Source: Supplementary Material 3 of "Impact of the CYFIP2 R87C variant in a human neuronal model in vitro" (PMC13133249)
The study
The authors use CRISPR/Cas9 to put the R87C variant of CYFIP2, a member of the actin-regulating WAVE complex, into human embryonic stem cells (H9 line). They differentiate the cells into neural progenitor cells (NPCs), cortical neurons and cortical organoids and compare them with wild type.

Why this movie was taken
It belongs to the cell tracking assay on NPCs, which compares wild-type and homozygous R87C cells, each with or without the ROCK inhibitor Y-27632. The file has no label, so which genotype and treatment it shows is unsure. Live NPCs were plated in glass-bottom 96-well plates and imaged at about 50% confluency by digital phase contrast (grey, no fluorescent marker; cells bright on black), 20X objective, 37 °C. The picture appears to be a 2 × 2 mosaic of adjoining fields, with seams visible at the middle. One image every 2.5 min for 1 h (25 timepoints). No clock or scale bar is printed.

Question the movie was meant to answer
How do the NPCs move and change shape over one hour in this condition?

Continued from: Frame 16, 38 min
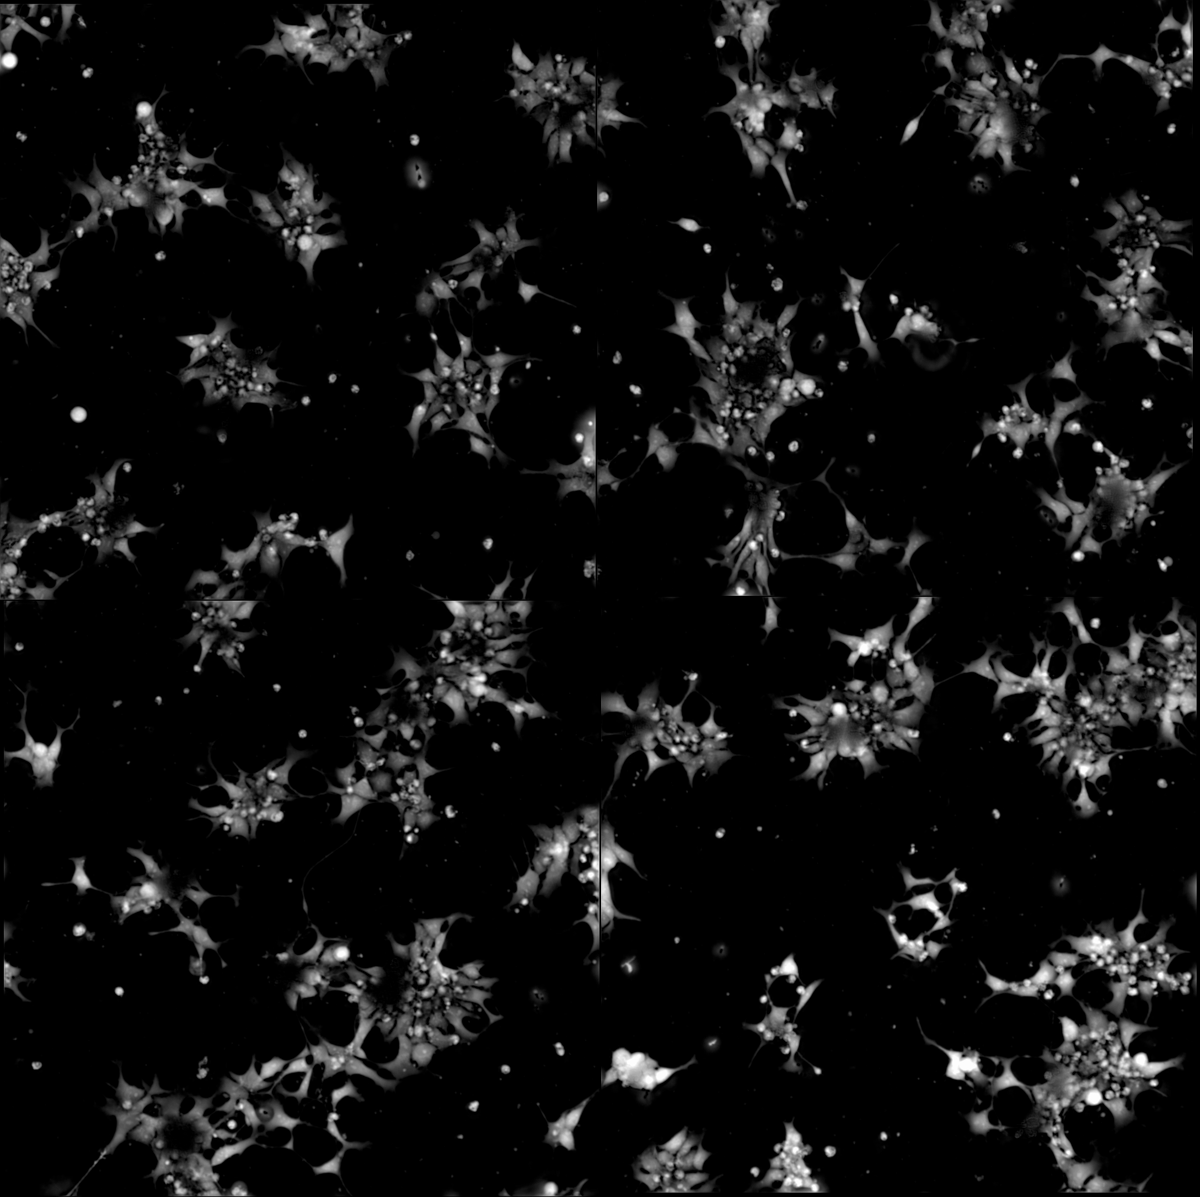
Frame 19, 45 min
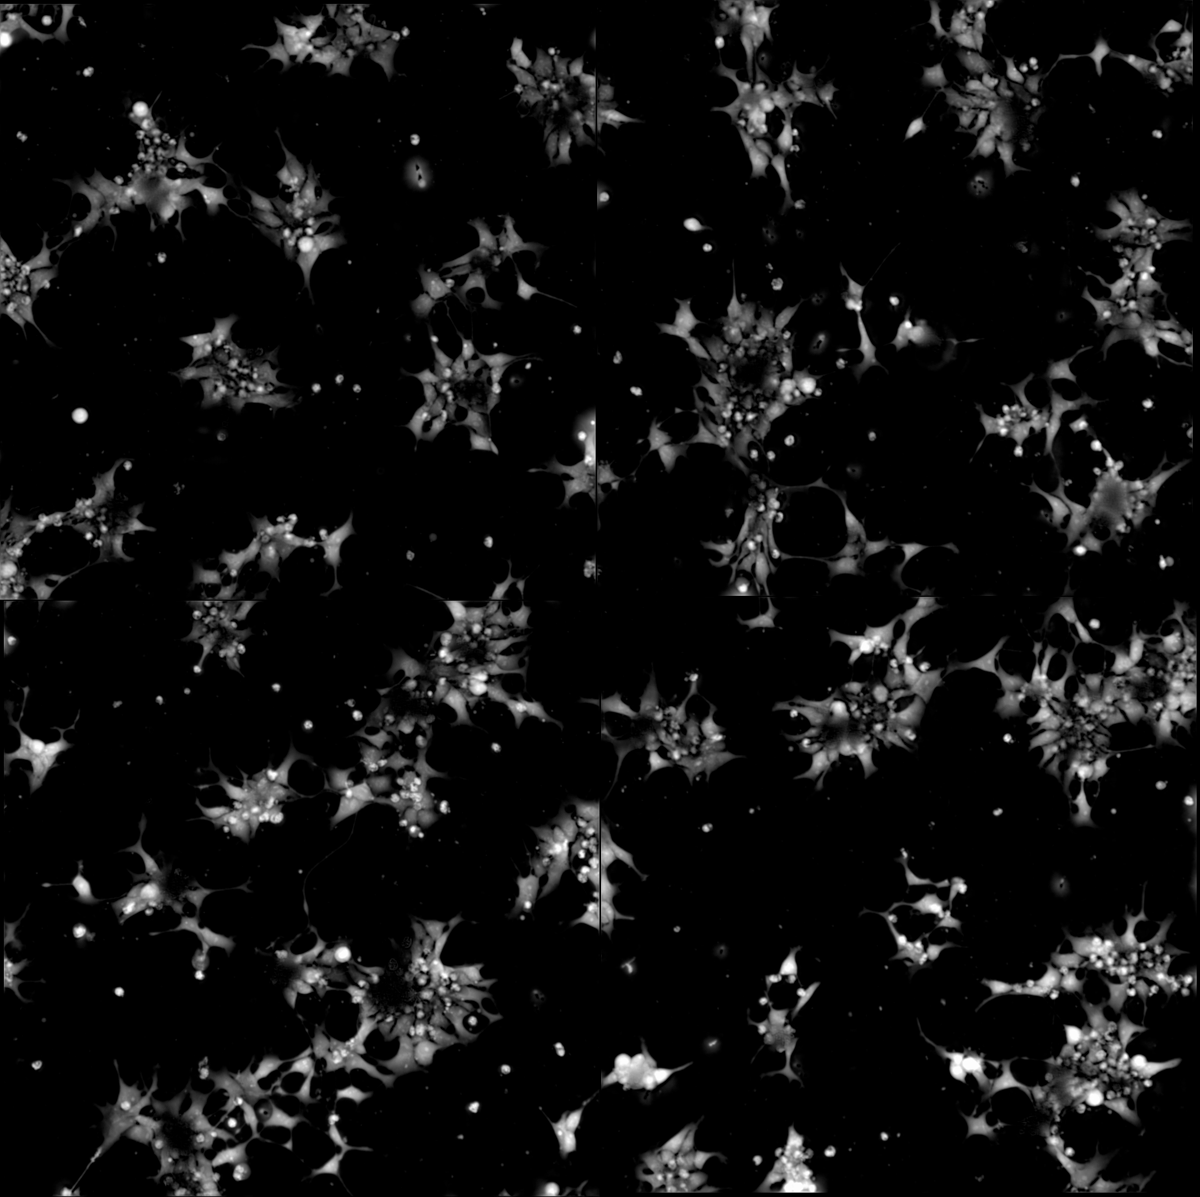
The progenitors now rebuild contacts as quickly as they lose them, and one thin link grows into a substantial bridge. Between the two large colonies on the right, a rim cell widens along the fine process joining them, and by 42–45 min a thick arm reaches the neighbouring colony. Probably the existing contact held while protrusion and cytoplasmic flow filled the link; cadherin adhesion could then stabilise it.

The ring-shaped cluster does the opposite: its second gap opens by about 42 min as the base of the sideways branch parts from the neighbouring process. The branch itself stays out, and the fine process from the ring's corner on the same side keeps lengthening. In the neighbouring cluster, the long process with a swollen tip is gone by 40 min, and a broad, forked foot grows out below by 42 min and persists. Loss of one adhesion therefore does not end protrusion locally, consistent with continuing Rac-WAVE activity. The spindle near the upper colonies shortens to a teardrop, while the large colonies still stay in place.

A tapered cell on the lower-right colony's rim draws in its point and swells toward a sphere, perhaps losing adhesion or entering mitosis.

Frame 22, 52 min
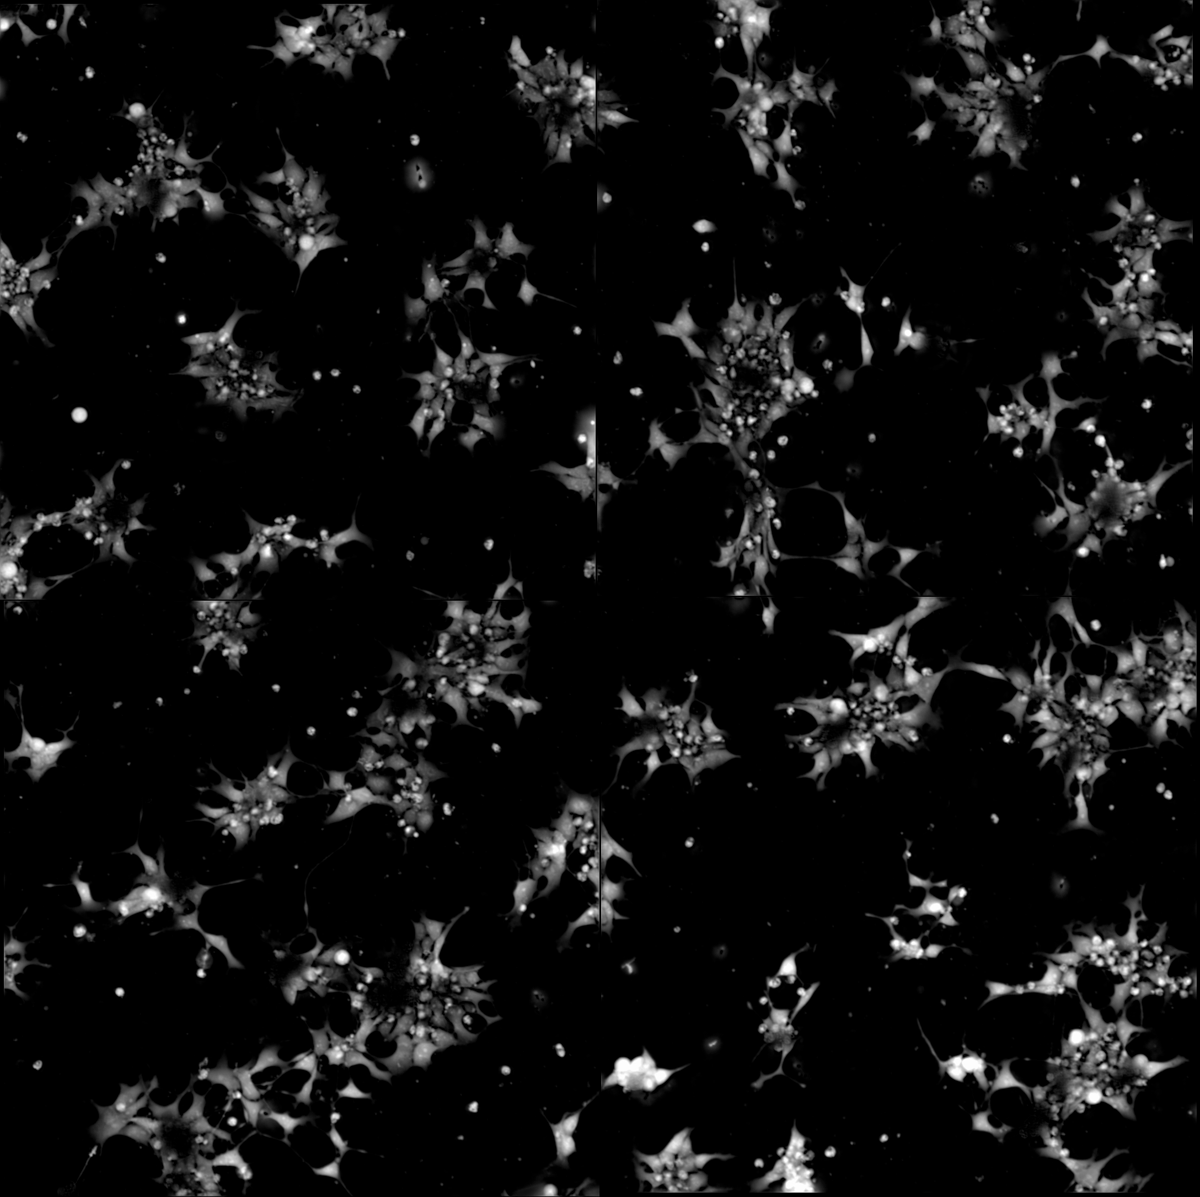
The progenitors are still trading one protrusion for another, and neighbouring colonies, even rim cells within the same group, do so independently. At the top of the large lower-left rosette, a rim cell that already reached outward with a broad foot parts from its neighbour and thins into a slender, curved arm by 50 min, its tip only slightly farther out. Side contact and foot width are lost while the tip holds, so this is mainly reshaping of an old arm. Over the same minutes, a tapered process on the rosette above it shortens and blunts. Local control of adhesion and contraction explains this better than a field-wide stimulus.

At the lower-left edge, a thick tail thins while its cell stays with the colony, suggesting that cytoplasm drains back before the tip lets go. A small teardrop cell beside the mid-left cluster stretches toward it. Below the large right-hand colony, the rim cell's foot widens into a broad arch on a stalk. The bridge between the right-hand colonies persists but narrows into a strap, so the contact is holding, possibly under tension.

The large colonies still barely move. The round cell at the upper-left colony's tip shows no cleavage, and the rim cell on the lower-right colony is now a sphere too.

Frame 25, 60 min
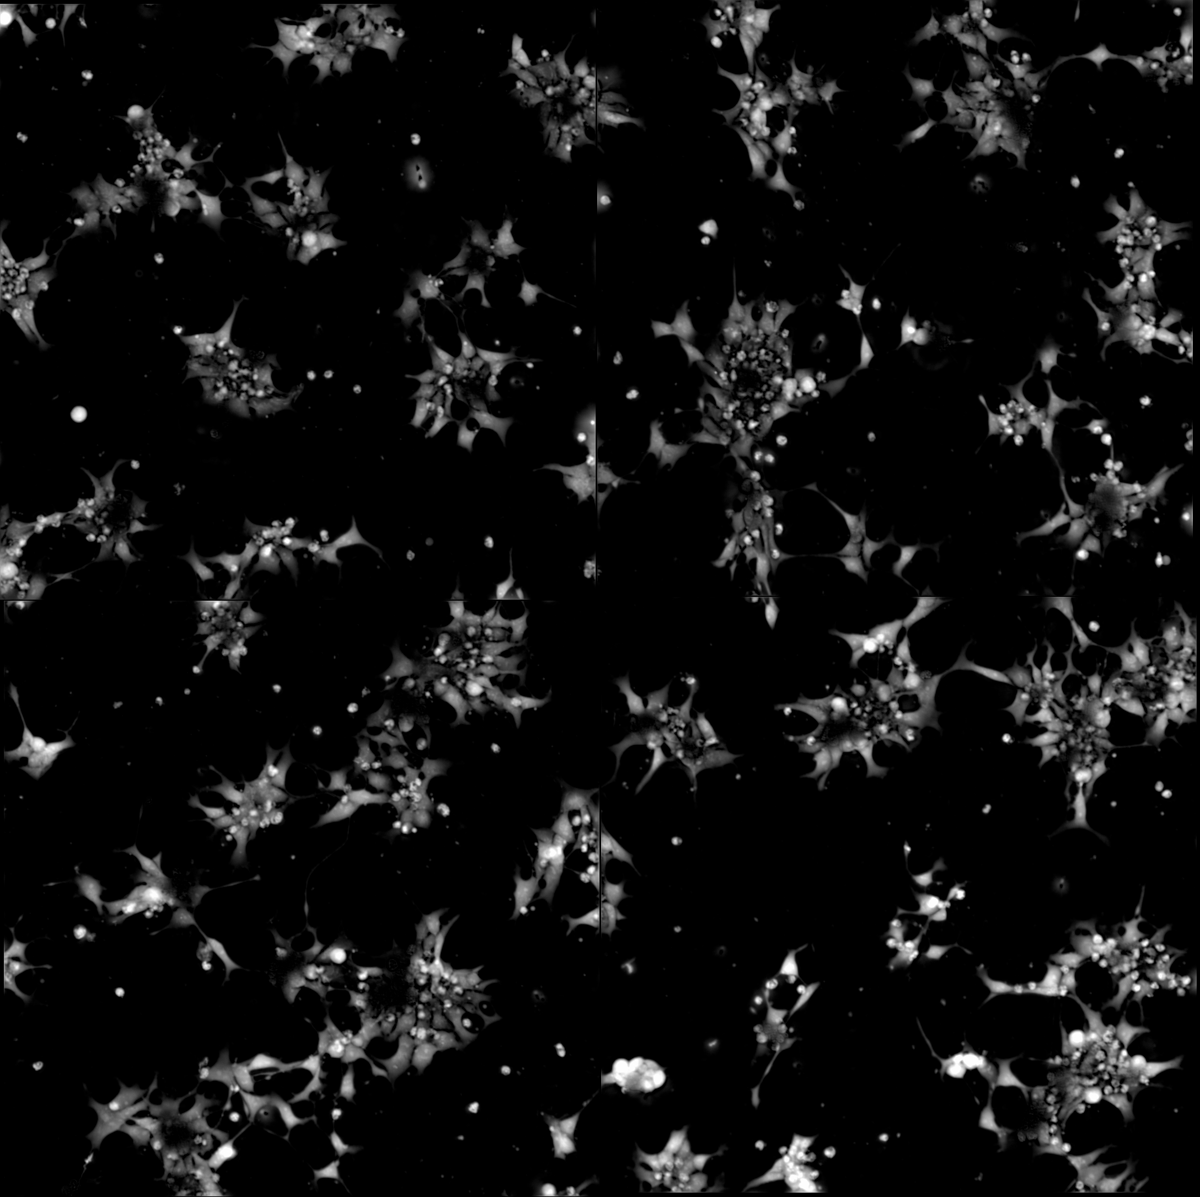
The progenitors end the hour as they began, reshaping arms around nearly stationary colonies, and contraction is now strong in places. The thick isolated cluster at the lower middle, already bright and lobed before this interval, loses its free pointed arm by 58 min and becomes a smooth-edged clump, so adhesions there probably failed under actomyosin tension. In the neighbouring cluster with the forked foot, that foot resolves into one long process with a swollen tip, suggesting that one branch held while the other let go. The ring-shaped cluster draws in its fine outward process. An upper-left colony also pulls its long downward tail back to a blunt edge.

Protrusion continues elsewhere: a rim cell at the right draws a blunt foot out into a tapered arm, while a fine link to the cluster above stands out by 58 min. The teardrop cell beside the mid-left cluster now reaches it. The strap-like bridge still holds.

The upper-left round cell has stayed uncleaved for about 30 min, so its state remains unresolved. Over the hour, the large rosettes shifted by under about 5% of their width while their rims were remade; only a few single cells changed place. Within this movie, neither genotype nor ROCK status can be inferred.

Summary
Human neural progenitors reshape themselves by balancing protrusion against contraction. From other work, Rac1 frees the WAVE complex, including CYFIP2, to drive Arp2/3-branched actin at the edge, and R87C makes that activation easier in a lamellipodium assay in mouse melanoma cells (PMC7348743), while ROCK keeps myosin II pulling on adhesions. No molecule was labelled here, so linking these pathways to the movements is inference. The progenitors began in rosette-like colonies with outward-pointing rim cells and stayed largely in place for the hour. A small cluster beside the large rosette spread by 15 min, lost one arm by 20 min and re-extended by 30 min. Another cluster, above the lower-right colonies, opened a gap between its cells at 25–30 min. One separate cell outside the upper-left colony joined its tip and rounded up by about 30 min; a rim cell of the lower-right colony rounded by about 50 min. Neither visibly divided. By 45 min a rim cell had thickened a fine link between two right-hand colonies into a bridge that held to 60 min. Probably local adhesion decided which arms lasted, since neighbours extended and retracted independently.

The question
The movie partly answers it. Progenitors changed shape within minutes, lengthening, forking, thinning and withdrawing arms, but after correction for stage drift the large rosettes moved by less than about 5% of their width between 0 and 60 min. Small clusters and isolated cells changed most: compare the cluster beside the large rosette at 0, 15 and 30 min, and the rim cell below the large right-hand colony at 0, 15, 30 and 60 min. Net movement was seen in single cells: the upper-left cell travelled nearly two body widths in 30 min. Most other events are visual judgements, not tracked speeds, and crowding limits them. Bright, thick cells can also fade and return without moving, so brightness alone is a poor guide to thickness or death. Three sister movies show similar restless rims, but they are unlabelled and differ in cell density, and the abundance of thin processes did not clearly sort them. The movie therefore cannot show an effect of R87C or Y-27632, and continued retraction does not exclude partial ROCK inhibition.

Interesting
Below the large right-hand colony, one rim cell withdrew a long process by 15 min, had a forked foot by 30 min and stood on a long stalk with a broad, arched foot by 60 min. Its body can be followed throughout, so the same cell regrew its protrusion. Retained polarity or an adhesive track could favour the same side. Sparse membrane labelling and patterned laminin would separate these.

The bridge between right-hand colonies thickened along an existing fine link, and the upper-left cell joined its colony along a thin tether. Contacts may guide cells and colonies toward each other. I am fairly sure of both sequences, but not of cadherin's role; N-cadherin imaging, blocking antibodies and laser cutting would test adhesion and tension.

The thick isolated cluster at the lower middle was already bright at 0 min, but lost arms over the hour, its outline shrinking by about 30%, and ended as a smooth, lobed clump. Contraction, detachment or early death would all fit, so confidence in the cause is low. Longer imaging with a caspase reporter, a myosin light chain reporter and acute blebbistatin could separate these.

